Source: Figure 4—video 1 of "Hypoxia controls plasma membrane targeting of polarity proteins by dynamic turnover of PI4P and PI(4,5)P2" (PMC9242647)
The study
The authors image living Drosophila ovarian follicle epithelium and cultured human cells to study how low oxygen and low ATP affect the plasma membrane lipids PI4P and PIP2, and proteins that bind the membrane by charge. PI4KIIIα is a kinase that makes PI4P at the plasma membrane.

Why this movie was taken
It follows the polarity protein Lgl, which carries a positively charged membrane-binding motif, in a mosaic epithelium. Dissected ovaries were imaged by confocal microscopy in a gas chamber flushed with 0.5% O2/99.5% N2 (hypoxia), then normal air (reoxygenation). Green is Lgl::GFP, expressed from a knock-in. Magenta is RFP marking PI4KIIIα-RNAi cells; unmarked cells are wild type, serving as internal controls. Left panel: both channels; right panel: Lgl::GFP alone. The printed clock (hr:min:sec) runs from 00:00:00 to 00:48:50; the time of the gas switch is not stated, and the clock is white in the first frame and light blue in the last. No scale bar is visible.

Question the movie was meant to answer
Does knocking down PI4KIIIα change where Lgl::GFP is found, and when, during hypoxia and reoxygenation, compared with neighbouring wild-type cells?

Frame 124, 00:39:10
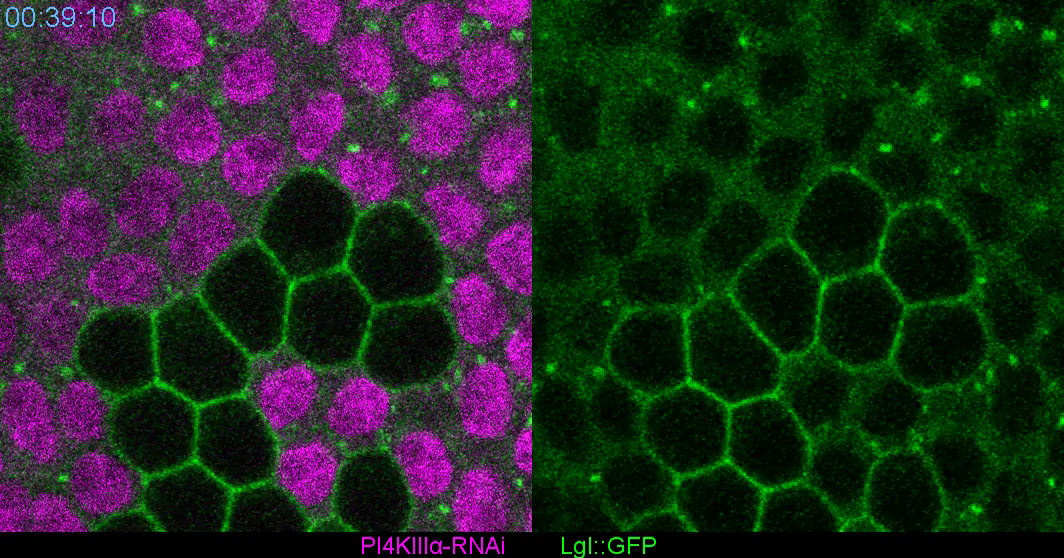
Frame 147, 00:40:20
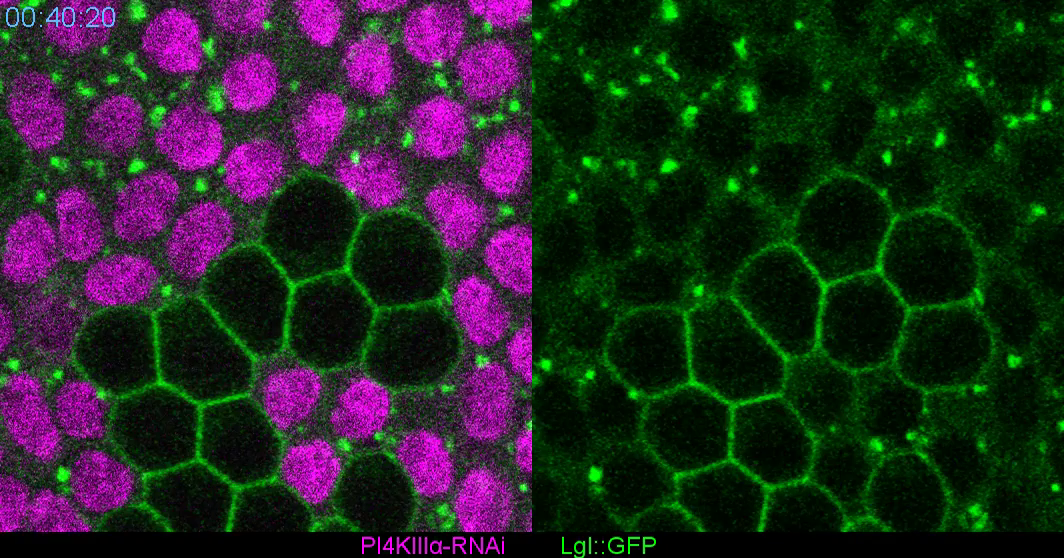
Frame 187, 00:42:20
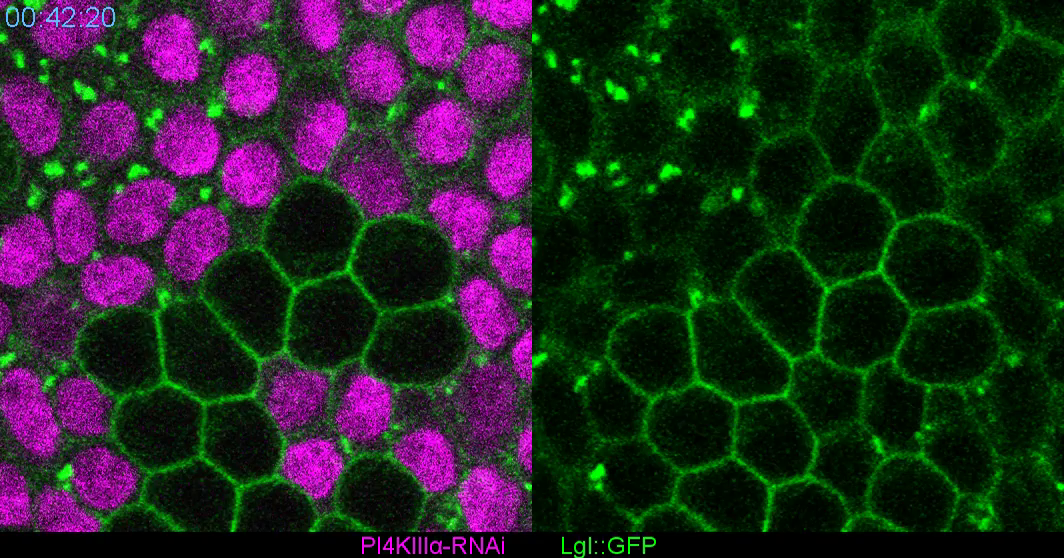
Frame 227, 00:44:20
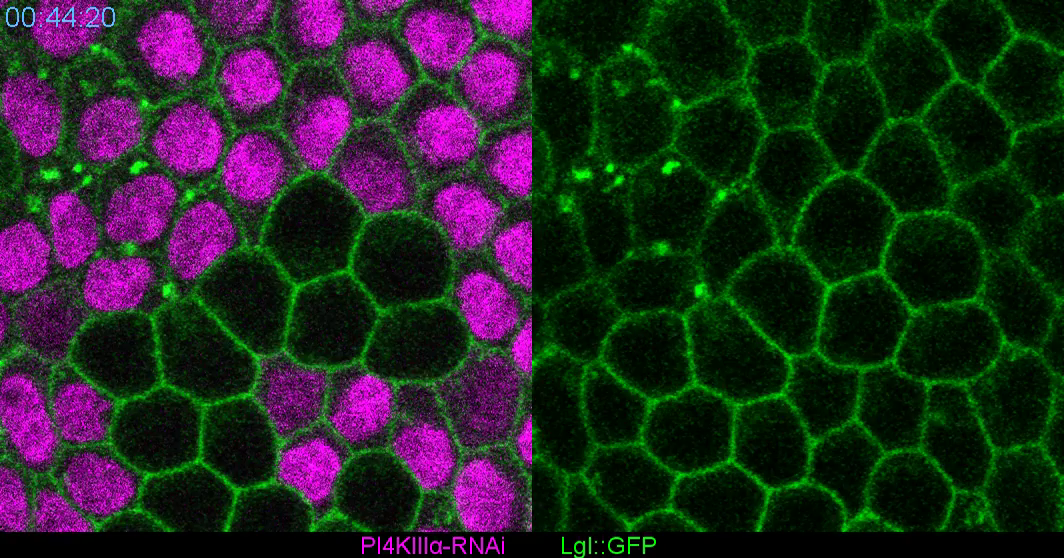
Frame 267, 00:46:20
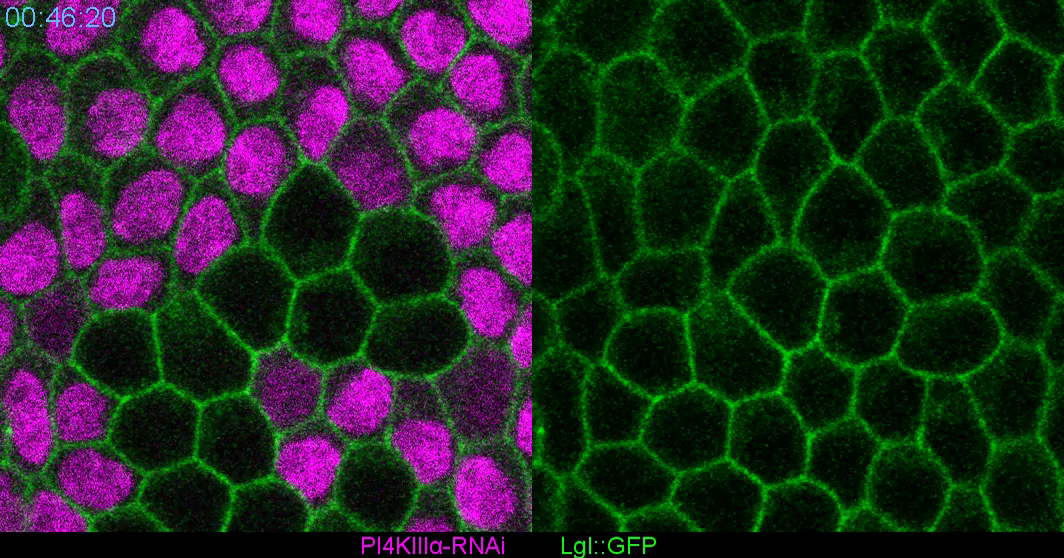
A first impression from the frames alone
Lgl collects in transient bright puncta in PI4KIIIα-RNAi cells during reoxygenation, before the plasma membrane reloads. Seen: from about 38:40 Lgl::GFP concentrates into puncta that brighten roughly in place while the haze thins, then dissolve as borders return (about 41:20-46:20). Wild-type cells in the same field show none. Puncta do not form during the much longer hypoxic phase, so they belong to recovery rather than to loss of Lgl from the membrane. Inference: when energy returns but plasma membrane PI4P/PIP2 refills slowly, another negatively charged site, such as Golgi or endosomes charged by other PI4-kinases, captures a basolateral polarity protein for a few minutes. Cortical patches or condensates are alternatives, because several puncta lie beside emerging borders.

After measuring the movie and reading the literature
Polarity protein Lgl briefly clumps during delayed recovery
In one movie, when air returns after low oxygen, most fly ovary cells short of the enzyme PI4KIIIα gather the polarity protein Lgl into bright dots for a few minutes before it returns to the cell surface, while normal neighbours send it straight back; the source paper already reports this.

Lgl sits at the plasma membrane by charge, so it should follow PI4P and PIP2. In this mosaic epithelium, hypoxia releases Lgl into the cytoplasm everywhere. When air returns, wild-type cells reload their borders directly, whereas knockdown cells first collect Lgl into bright dots. The first reader saw this correctly.

The evidence is one movie. With a threshold just above wild-type border brightness, there are no spots in hypoxia. In knockdown territory they rise from 4 at frame 120 to 39 at frame 174 and fall to 3 at frame 251; wild-type territory never exceeds 6. Of 36 knockdown nuclei, 32 had a spot nearby in at least three images. That rule also flags 11 of 12 wild-type nuclei, so it does not discriminate; on the overlay those wild-type detections lie at cell junctions and the clone edge, not in the cytoplasm. Drift is at most one pixel. Some saturation at the peak blunts brightness, and one bright remnant in the lower field persists to the end.

Other movies set limits. In the same knockdown, the PIP2 probe forms similar transient dots, although my count separates these poorly from wild type (10 against 6). PI4P dots occur in both genotypes and persist. Lgl makes a few brief dots in triple PI4-kinase knockdown and none in rbo or ttc7 knockdown. Slow membrane recovery is therefore not enough, and the result should not be widened to PI4KIIIα-complex loss in general.

The best explanation is that an internal membrane regains negative lipid first and captures Lgl until the plasma membrane outcompetes it. The sequence is seen; the cause is not. Organelle identity, lipid identity and charge dependence are untested here. Early dots are no nearer to later borders than random cytoplasm, which weakly disfavours cortical patches. Condensates remain possible. My attempt to couple dot timing to border return cell by cell failed.

None of this is new. The source text states that Lgl::GFP formed transient intracellular puncta before membrane recovery, citing this movie. Figure 4 marks them with arrowheads and shows them as a kymograph. The discussion likens them to the PIP2-positive puncta, admits that colocalisation is unproven and notes the rbo exception. The nearest outside paper I opened shows a polybasic protein gathering on PI4P-rich Golgi membrane. What I add is a spot count and a rough location test. The observation is right, and the source already explains it as far as the data allow.

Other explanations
1. Cortical patches at emerging borders, about 15%. FOR: at f145-180 puncta lie as near to later borders as random cytoplasm does (median 5.4 against 5.7 px; 50% against 47% within 5 px), so some sit at borders. AGAINST: early puncta (284 observations, f118-145) are not closer (7.0 against 5.7 px; 40% against 47% within 5 px). One optical plane and imperfect segmentation make this a weak test.
2. Protein condensates without membrane, about 15%. FOR: they appear as the haze thins, roughly in place, and dissolve; PIP2-positive puncta alone are not sufficient (rbo). AGAINST: PLC-PH, an unrelated lipid probe, does similarly in the same RNAi. Not excluded.
3. Effect of RFP or of clone induction alone, below 4%. AGAINST: no Lgl puncta in RFP-marked rbo or ttc7 clones. Those are other RNAi lines; no RFP-only clone or second single PI4KIIIα line was available, so an off-target effect of this line is not directly tested. A separate 3KD construct gives only a few puncta.
4. Focus, drift or display artefact, about 1%. AGAINST: wild-type cells in the same field, drift at most 1 px. Saturation only blunts peak brightness.

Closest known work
PMC9242647 (source; opened): same observation in the same movie, with nearly the same PIP2/PI4P interpretation. Left as new: only my spot count over time and a weak border-distance test. 
PMC9402428 (NLRP3; passages opened), nearest outside paper opened: a polybasic region binds PI4P on dispersed trans-Golgi and gathers in puncta. Same electrostatic principle; different protein, stimulus and cells, and there it leads to ASC polymerisation and signalling.
PMC4931008 (Arf6 knockout; abstract opening only): increased endosomal PI4P; no Lgl or hypoxia in the part read. 
PMC8774046 (plant PI4Kα1; abstract opening only): plasma membrane PI4P drives electrostatic targeting. 
Nakatsu et al. 2012, cited by the source for PIP2-positive vesicles in PI4KIIIα knockout fibroblasts: did not come up in my searches, not read.

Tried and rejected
- Local-background spot counter and disk-opening counter: counted border fragments as puncta, giving high counts in normoxia in both genotypes. Replaced by an intensity threshold.
- Per-cell timing of nuclear RFP return, puncta and border recovery: 8 cells, puncta measure contaminated by borders; nuclear RFP versus puncta onset rho 0.66, p 0.07; puncta peak versus border return rho 0.27, p 0.53. Tight cell-by-cell coupling is therefore not shown.
- Per-nucleus count: 32/36 RNAi but also 11/12 wild type because of junctions and clone-edge spots; it cannot separate genotypes by itself.
- Threshold count in other movies: in PLC-PH RNAi 10 against wild-type 6, and in 3KD RNAi 5 against 2 with bright borders included (9 RNAi spots in normoxia); those movies are judged by eye.

